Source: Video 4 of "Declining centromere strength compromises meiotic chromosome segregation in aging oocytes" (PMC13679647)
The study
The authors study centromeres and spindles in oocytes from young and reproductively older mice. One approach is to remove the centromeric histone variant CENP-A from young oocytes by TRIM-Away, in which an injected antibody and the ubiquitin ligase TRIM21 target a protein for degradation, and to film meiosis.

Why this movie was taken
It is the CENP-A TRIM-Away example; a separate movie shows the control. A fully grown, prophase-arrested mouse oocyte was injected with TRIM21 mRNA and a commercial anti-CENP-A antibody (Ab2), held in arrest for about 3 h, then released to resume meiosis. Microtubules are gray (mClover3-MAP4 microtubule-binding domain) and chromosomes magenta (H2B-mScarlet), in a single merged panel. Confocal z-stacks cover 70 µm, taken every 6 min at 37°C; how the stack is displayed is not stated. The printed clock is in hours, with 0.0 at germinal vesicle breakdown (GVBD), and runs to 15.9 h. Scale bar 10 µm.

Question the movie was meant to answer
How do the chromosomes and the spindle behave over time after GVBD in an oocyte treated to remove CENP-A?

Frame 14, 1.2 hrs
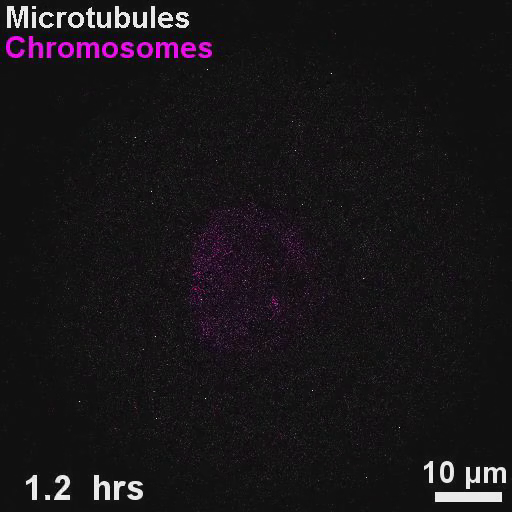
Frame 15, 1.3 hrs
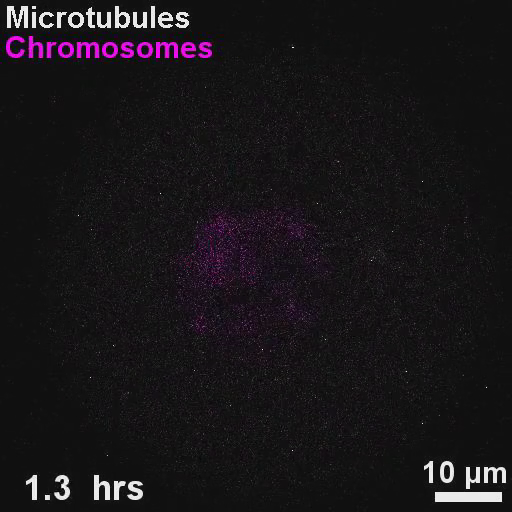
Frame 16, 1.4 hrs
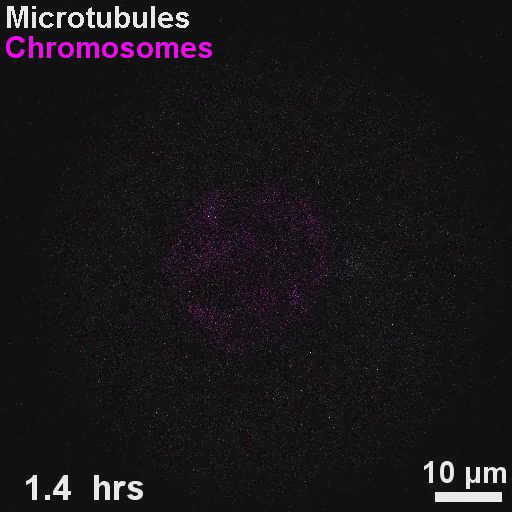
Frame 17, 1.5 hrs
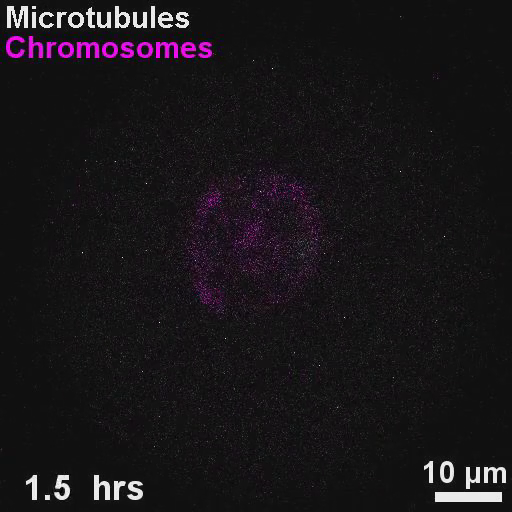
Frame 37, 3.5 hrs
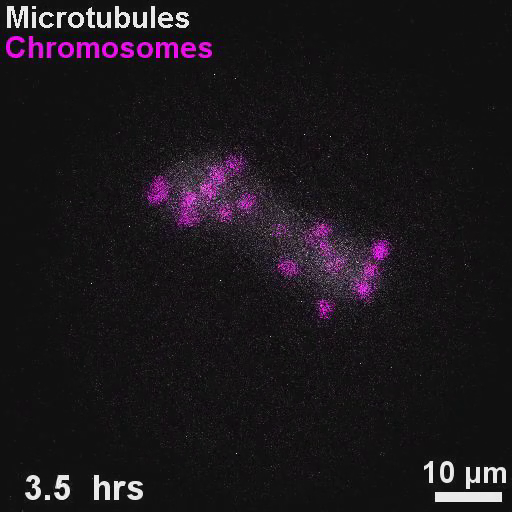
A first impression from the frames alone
The meiosis I spindle overstretches into a dumbbell, then shortens and refills its waist without dividing. Seen: the MAP4 array lengthens from about 30 µm (2.5 h) to 43-45 µm (3.2 h) with a thin waist. Bivalents spread into two loose groups about 23 µm apart. It then shortens to about 30 µm and fills in by 3.8 h, and the groups merge. Reversal is unexpected if outward sliding is simply unrestrained, because something must later oppose it while bivalents are still unaligned. By the notes, an oocyte given a fifth of this antibody also overstretched and later gathered its chromosomes, whereas two controls and a second-antibody oocyte did not. Overstretching and lasting misalignment may therefore be separate effects. Guess: a brief imbalance between kinesin-5 sliding and crosslinking or minus-end clustering, corrected as crosslinkers accumulate; or an effect peculiar to this antibody.

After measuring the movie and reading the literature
Egg-cell spindle overstretches, then shortens before dividing
In one mouse oocyte given an antibody meant to destroy the centromere protein CENP-A, the first division spindle stretched to about 43 µm, against 28-31 µm at most in two controls, and then shortened to about 27 µm within roughly half an hour without dividing; one of the two other treated oocytes with visible microtubules overstretched similarly.

Two limits come first. There is one oocyte per condition and no z-stack, so neither frequency nor true 3D length can be measured. No source figure could be opened.

What is seen: in this anti-CENP-A oocyte the microtubule array grows from 29 to 43 µm in about 36 minutes, its waist thins to 5.5 µm, and chromosomes part into two loose clusters 25 µm apart. It then shortens to 27 µm, most of it within 24 minutes, the waist widens to 13-14 µm and the clusters merge. Three thresholds agree. Simple tilt would shorten the image but not widen its waist beyond the earlier lobes or spread chromosomes sideways, and both occur. Estimated volume drifts by a few tens of per cent, so I do not use it as proof.

How general is it? Overstretch beyond 40 µm occurs in 2 of 5 microtubule movies: both given antibody 2, neither control, and not the single antibody-1 oocyte. The thin-waisted dumbbell occurs in 1 of 5. The one-fifth-dose oocyte stays long for about an hour before shortening, so the quick recoil is also a single case. A chromosome-only antibody-2 movie shows two clusters that merge, then scatter again. Both controls overshoot slightly, by 4-8 µm.

The best reading, about 50% likely, is an exaggeration of a normal phase. KIF11 sliding lengthens the spindle, and firm kinetochore attachment limits it: oocytes with unstable NDC80 attachments make excessively long spindles. Shortening while chromosomes remain scattered is not as surprising as the first reader thought. Oocytes with excess HSET make spindles averaging 36 µm early on, with chromosomes scattered pole to pole, that shorten to control length by 7 h. That is the nearest paper opened. What remains new is overlength after anti-CENP-A, in two oocytes.

Cause and mechanism are untested. The available dose comparison speaks against a simple rule: the 50% depletion overstretched while the 76% depletion with antibody 1 did not, although that spindle may be seen partly end-on. An effect peculiar to antibody 2, or ordinary variation, each keeps about 20%. The first reader's separation of overstretching from misalignment fits three oocytes and no more.

The source text reports persistent scatter, transient dispersal in controls, and scatter volume, but no spindle overstretch or recoil was found in the passages searched; Courtois 2021 was unavailable. The result is real in the pixels, narrow in number, and a new case of a known kind. Spindle length over time in the authors' existing stacks would settle it.

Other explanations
1. Antibody-2 effect independent of CENP-A (off-target, or antibody/TRIM21 bulk at centromeres), about 0.2. For: 2 of 2 Ab2 microtubule movies overstretch, 0 of 1 Ab1. Against: V9, also Ab2, shows no clean recoil. V6 is broad (waist to about 19 µm, eccentricity 0.4-0.7), so may be seen partly end-on, hiding length.

2. Oocyte variation in normal bipolarization, about 0.2. For: both controls overshoot mildly; the paper says controls transiently disperse chromosomes along the axis; one chosen oocyte per condition. Against: 43-45 against 28-31 µm, but with only two controls.

3. Mostly tilt or drift, about 0.05. Against: widened waist and perpendicular spread. For: no z data; volume not constant.

4. MAP4 probe load, about 0.05. Against: controls carry the same probe. Display brightness cannot settle dose because scaling is unknown.

5. Abortive anaphase, very low: groups re-merge with bivalent-sized bodies still present, and anaphase follows at about 8.5-8.9 h.

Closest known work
NEAREST OPENED: PMC5797964 (Bennabi 2018; passages). Mouse oocytes with excess HSET: early spindles mean 36, maximum 54 µm at 1.5 h, chromosomes scattered pole to pole, shortening to control length by 7 h. Same: transient overlength with scatter, then shortening. Differs: motor overexpressed, kinetochores not targeted, slower shortening.

PMC12214816 (passages): NDC80-9D oocytes give an excessively elongated bipolar spindle; cites Courtois 2021 for stable attachments limiting elongation. Differs: no reversal in the passages read. Courtois 2021 (PMC8024892) itself was unavailable, so whether it describes reversal is unknown.

PMC7253481 (opened): Ndc80 deletion gives dynamic, aberrant shapes without stable bipolarity; controls make multiple bipolarization attempts. Differs: instability, not one stretch and recoil.

PMC12457643 (passages): KIF11 sliding drives elongation.

LEFT AS NEW: large transient overlength in oocytes given anti-CENP-A (2 oocytes, one antibody), and a fast thin-waisted recoil (1 oocyte).

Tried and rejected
Tilt as sole cause: unlikely from waist and perpendicular spread, not excluded without z. Threshold artefact: rejected. Duplicated frames: none in 22-49. Unique to V4: rejected for overlength, upheld for the dumbbell. Absent from controls: narrowed, 2 of 2 overshoot by 4-8 µm. Fast recoil as general: not supported, V16 plateaus about 1 h. Constant volume as proof against tilt: withdrawn. Damped oscillation: not claimed. Dose dependence: the available comparison runs against it.

